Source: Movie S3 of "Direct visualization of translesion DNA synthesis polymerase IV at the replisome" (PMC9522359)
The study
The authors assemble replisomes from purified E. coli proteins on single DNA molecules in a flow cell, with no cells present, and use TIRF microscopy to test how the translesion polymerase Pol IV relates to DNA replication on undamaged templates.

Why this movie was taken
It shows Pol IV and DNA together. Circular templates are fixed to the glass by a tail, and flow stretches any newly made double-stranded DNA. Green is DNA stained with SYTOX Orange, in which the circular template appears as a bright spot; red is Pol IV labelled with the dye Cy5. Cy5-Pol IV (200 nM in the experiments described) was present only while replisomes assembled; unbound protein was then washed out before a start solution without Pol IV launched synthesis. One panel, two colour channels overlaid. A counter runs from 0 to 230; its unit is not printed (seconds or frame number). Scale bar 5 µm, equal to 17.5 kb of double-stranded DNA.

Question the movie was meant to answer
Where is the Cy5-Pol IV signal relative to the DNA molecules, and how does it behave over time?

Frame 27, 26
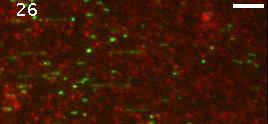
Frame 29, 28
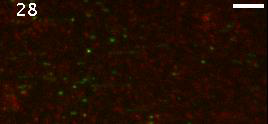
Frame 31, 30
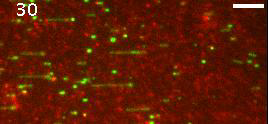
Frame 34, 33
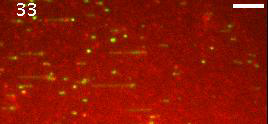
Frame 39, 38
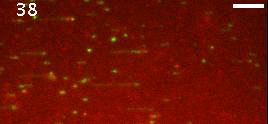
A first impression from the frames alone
Cy5-Pol IV stays at or near growing ends on undamaged DNA for tens of counts, with no Pol IV in the start solution. In the frames, Cy5-rich spots move with lengthening ends of several tails while nearby compact templates stay fixed. The clearest runs are the tail near the clock at about clock 126 to 155 and the lowest tail at about 184 to 230. Polymerases that bind only the β clamp are generally expected to dissociate or be left behind on finished duplex. Long co-travel after washout therefore suggests that Pol IV has a durable attachment at or close to the replisome. That step is inference: binding to nearby duplex, or rebinding from leftover protein, is not excluded.

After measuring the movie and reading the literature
Labelled Pol IV rides with growing DNA ends
On five long DNA molecules in this flow-cell movie, dye-labelled Pol IV is concentrated at the growing end from mid-movie on, and on three of them its stepwise movement clearly matches that end, which is the result the source paper made the movie to show.

Two tests needed for the full interpretation cannot be run here: no fork marker shows where the replisome is, and no unlabelled chase shows whether one Pol IV molecule stays. The test that could be run, whether red and green ends share their steps, is clear on three of five tails, mixed on one and failed on one, probably through tracking.

The replisome pushes its circle downstream as it spins out duplex. Pol IV carried with it should stay just behind the circle; Pol IV left on finished DNA should keep a fixed place. All five long tails show a red line following the green end. From clock 100 the end is redder than equal-length duplex windows in 93-99% of comparisons, and the reddest window in 90-123 of 131 frames. Four tails beat a shifted-path null over most of their later course; the lowest is borderline in places, yet has among the best step agreement. Tail bodies are almost free of red, so DNA stain is not the main source.

The first reading is too wide in three ways. Every tail has an early stretch without significant end red, so frame 16 is too early. The signal is not constant: it rises on the clock-side and lowest tails and disappears on the tail below the crowd, whose end stops advancing. And at the clock-side tail's large jump red lags green and dims. Some jumps are likely release of stuck DNA, which would carry any bound dye.

Seen, then: Pol IV is enriched at these five growing ends, and moves with three of them in detail. Attachment through the replisome is inferred. The paper supports it with 53 tracked forks, about 80% co-migration, a matching position and slower synthesis, and clamp-tail deletion removes slowing. That mutant was scored for speed, not Cy5 travel, and the comparison forks lacking Cy5 number eight.

This is the source paper's headline result, in its text, Fig. 3 and Fig. S3. It contrasts with brief Pol III-Pol IV co-occupancy on a clamp and weak fork enrichment in undamaged cells. Three other movies viewed have only a DNA channel.

The only possible addition is late gain of Cy5 on two of five tails, with a red haze present from about clock 30. Focus and display scaling explain it as well, so it stays a lead needing raw two-channel data.

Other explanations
1. SYTOX bleed-through: against, tail bodies nearly red-free and D keeps a green tip while losing red; but red and green intensity at the end correlate (r 0.32-0.69) and many static green spots carry some red (ratio -0.04 to 1.06), so a contribution at bright tips is possible (21, 28). About 0.05. 2. Chance spots or haze: against in B and D by both nulls; E passes step matching but is borderline in intensity; C passes intensity but is mixed on steps; A passes intensity, fails steps (33, 39). About 0.03 for the group. 3. Pol IV on the circle or new duplex close behind the fork: the movie cannot separate these at about 0.56 kb per pixel; the paper's offset argues for the fork (7). About 0.12. 4. Replacement from leftover Cy5-Pol IV: fits haze from clock 30 and late gain (1, 33); against, the paper says unbound protein was washed out (15), and haze and gain may be laser, focus or scaling. About 0.2 for at least some tails. 5. Abrupt jumps are release of stuck DNA, not synthesis: likely for some, and would drag any bound dye, weakening jump evidence for a fork location and inflating step matching (16, 28; inference). These rivals overlap.

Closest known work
Nearest: PMC9522359 (opened), the same movie and claim; nothing of the main finding is left as new. PMC5419744 (opened, passages): labelled Pol III* at the tip of rolling-circle DNA, kept on dilution, exchanged when free copies exist; different polymerase. PMC5731819 (opened, passages): Pol III core and Pol IV do not form a stable complex on a clamp (co-localisation about 8 s) - opposite tendency, different substrate. PMC5792023 and PMC5735139 (opened, passages): Pol IV mostly away from, or weakly enriched at (g(r) about 1.5), replisomes in undamaged cells. PMC11253446 (opened, passages): review citing the source. PMC11381352 (listing only, not opened): B. subtilis Pol Y1 as constitutive replisome component. Left as possibly new: only the late gain on 2 of 5 tails, unverified.

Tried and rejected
Raw rank correlations 0.985-0.995: both tracks rise, guide shared, so not evidence (21). Step readout at B's jumps: green edge stuck on a static spot, discarded (28). First shared-step test crashed (36) and was rerun (39); its A result is unfavourable and kept. First kymograph scripts gave no output or crashed (5, 11). sm01, sm03, sm08 as Cy5 controls: no Cy5 channel (12, 13, 37). Tail F (y=53) has red at its end but moves little; not counted. No occupancy fraction claimed because tails were picked by eye. My first report said A's jump was shared by both colours and that red was 3-7 times duplex; corrected to a lagging red peak and 3.5-5.5 times.

